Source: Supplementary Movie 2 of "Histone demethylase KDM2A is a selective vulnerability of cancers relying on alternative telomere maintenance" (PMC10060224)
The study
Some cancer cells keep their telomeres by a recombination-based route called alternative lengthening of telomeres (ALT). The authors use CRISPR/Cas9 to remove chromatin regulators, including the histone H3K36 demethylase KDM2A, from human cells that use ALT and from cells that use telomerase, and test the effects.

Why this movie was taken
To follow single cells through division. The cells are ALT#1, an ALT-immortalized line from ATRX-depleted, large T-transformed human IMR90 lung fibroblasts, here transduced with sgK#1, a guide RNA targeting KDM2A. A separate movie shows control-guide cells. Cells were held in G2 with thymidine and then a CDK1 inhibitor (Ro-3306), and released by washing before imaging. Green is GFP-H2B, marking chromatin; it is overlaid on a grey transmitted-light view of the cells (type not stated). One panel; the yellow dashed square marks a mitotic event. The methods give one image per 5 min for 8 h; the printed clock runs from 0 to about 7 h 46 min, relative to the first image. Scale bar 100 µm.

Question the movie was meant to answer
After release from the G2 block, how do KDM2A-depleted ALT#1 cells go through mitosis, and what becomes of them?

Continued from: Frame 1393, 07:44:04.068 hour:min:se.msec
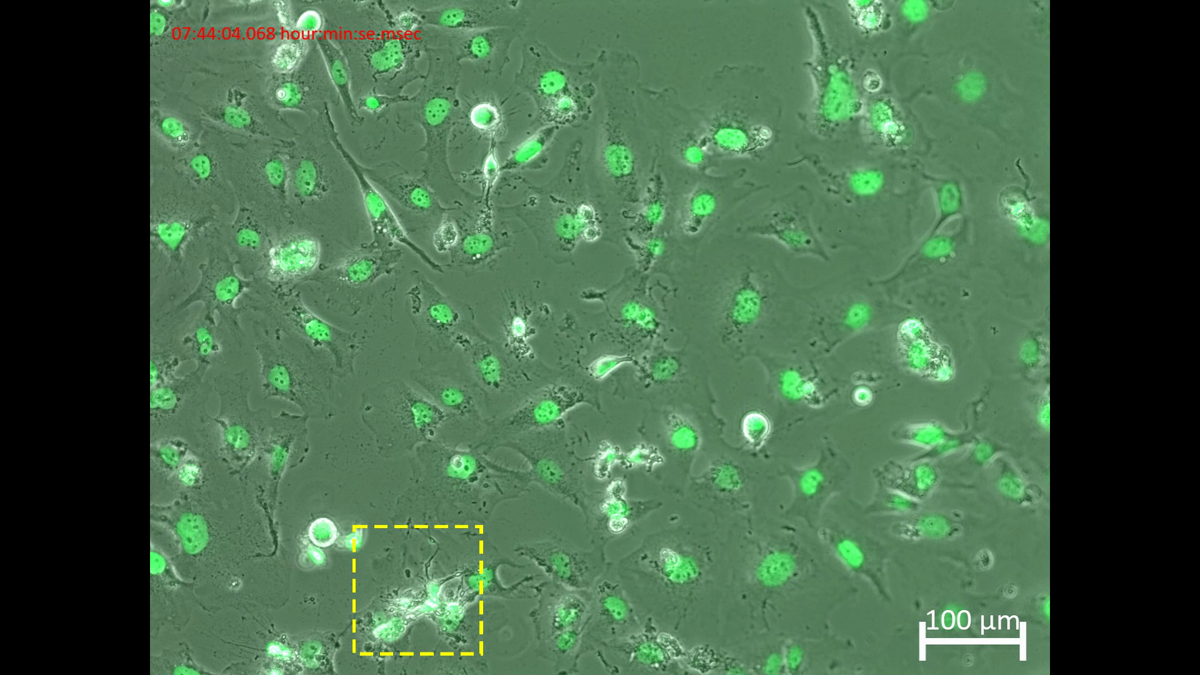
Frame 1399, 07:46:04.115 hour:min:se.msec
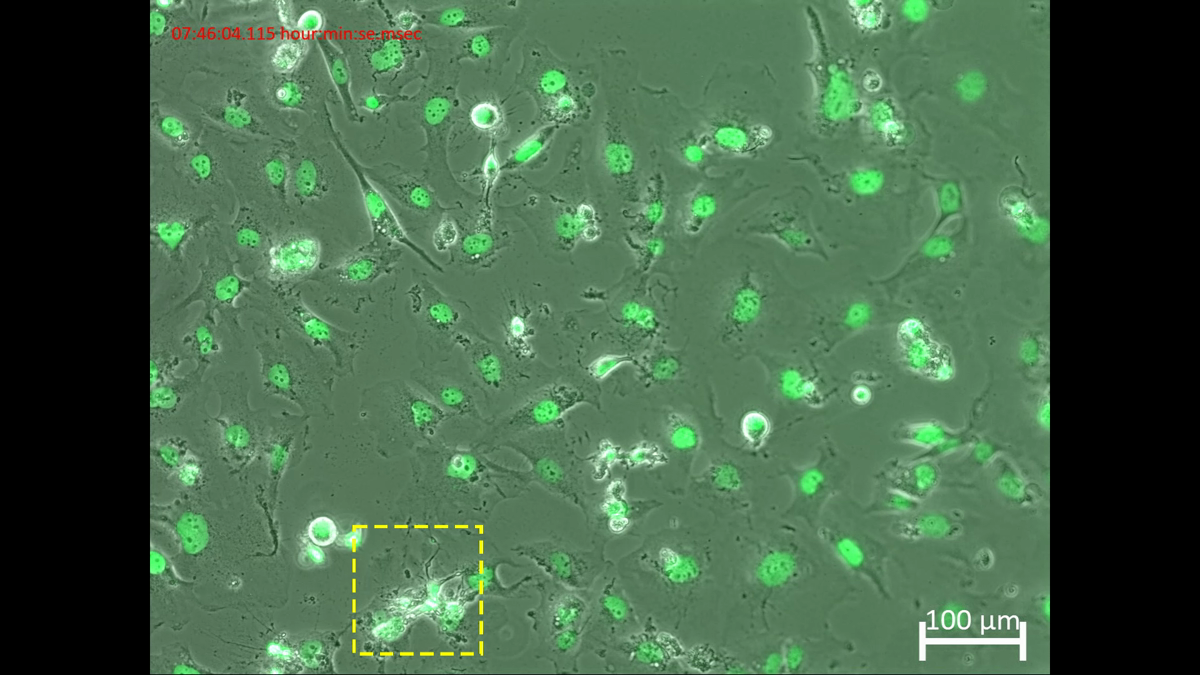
The cells make no visible stage transition in these last two minutes, so the movie ends with several fates still open. The cell beside the box, the one right of centre and the upper-middle one stay round with undivided H2B-labelled chromatin. They are probably still under cortical tension, but two more minutes cannot separate normal mitosis from a checkpoint hold. The two blebbing bodies below the centre are now about 28 µm apart, still linked by a thin H2B strand and not spreading, so anaphase and furrowing are clear but final separation is not.

The boxed cell ends with branched processes around several uneven H2B masses, some of which may belong to overlapping neighbours. After about four hours rounded, it never resolved into two daughters, which supports failed mitosis, though survival with fragmented nuclei and death cannot be told apart. Other cells did segregate their chromosomes, some in two and some in three or more directions, so cells here can reach anaphase but often not a clean one. Linking this to KDM2A loss or to telomeres needs counts against control cells and telomere markers.

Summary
ALT fibroblasts rebuild their telomeres by recombination, and linked telomeres must come apart before chromosomes can segregate. Washing out the CDK1 inhibitor should release G2 cells into mitosis, and by 44 min several cells, the boxed one among them, had retracted and rounded; new rounding was still seen after seven hours. The early cells then stayed round for about one to five hours, and most left mitosis abnormally. The lower-right cell opened a Y-shaped plate into three chromatin sets at about 1 h 30 and split into three bodies by 1 h 50. The central cell parted a cross-shaped plate in several directions at 2 h 48–2 h 54, pinched, and merged again. The boxed cell stretched and scattered its chromatin from 4 h 42, about four hours after rounding, blebbed, and stayed branched with uneven lumps. The cell left of centre blebbed from 2 h 20 and re-spread around several lumps. Two-way anaphase was seen at the left edge (3 h 24), beyond the box (5 h 02, later drawn back together) and in a late-entering cell (7 h 26). The lower-edge cell ended with two nuclei. Two right-edge cells probably died after blebbing. Several spread cells collapsed without rounding, probably apoptosis from interphase.

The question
The movie answers this partly. These guide-treated cells enter mitosis, are often held for hours, and commonly reach a faulty anaphase rather than none: three-way or multi-way separation, furrows that regress, and H2B strands between sets. The boxed cell is round with one chromatin mass at 1 h 42 and 3 h 30, in pieces by 5 h 08, and branched at 5 h 46 and 7 h 46; H2B alone does not tell survival from death there. In the control-guide movie, the boxed cell separates its chromatin at about 1 h 32 and has two nuclei by 3 h 20. Yet at least four other control cells that had rounded by about 44 min were still round at 4 h 20, and long holds, blebbing and lobed nuclei occur there too. So these defects are not unique to the KDM2A guide, and an effect would have to show as a difference in frequency. Neither telomeres nor KDM2A loss is shown.

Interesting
First, chromosomes separated in three or more directions in the lower-right and central cells, and possibly in the boxed one. I am fairly sure of the first two. The spindles probably had extra poles, from earlier polyploidy, from poles splitting during a long hold, or from the G2 block. Labelled centrosomes and tubulin in both guides would separate these.

Second, the late-entering cell reached anaphase about 75 minutes after condensation, while the boxed cell was held for about four hours. Leftover Ro-3306 may slow the early cells, since low doses alone stall mitosis in other human cells (PMC4589785), or late cells may retain KDM2A. I am unsure. Imaging unsynchronised cells, then staining the same cells for KDM2A, would test this.

Third, a thin H2B strand linked the late-entering cell's daughters for over ten minutes, and the cell beyond the box drew its two sets back together after one appeared. Bridging chromatin may block abscission. My confidence is moderate, because cleanly dividing control cells also show faint H2B between their sets. High-magnification imaging of H2B, a membrane marker and tagged TRF1 would show whether the strands end at telomeres.

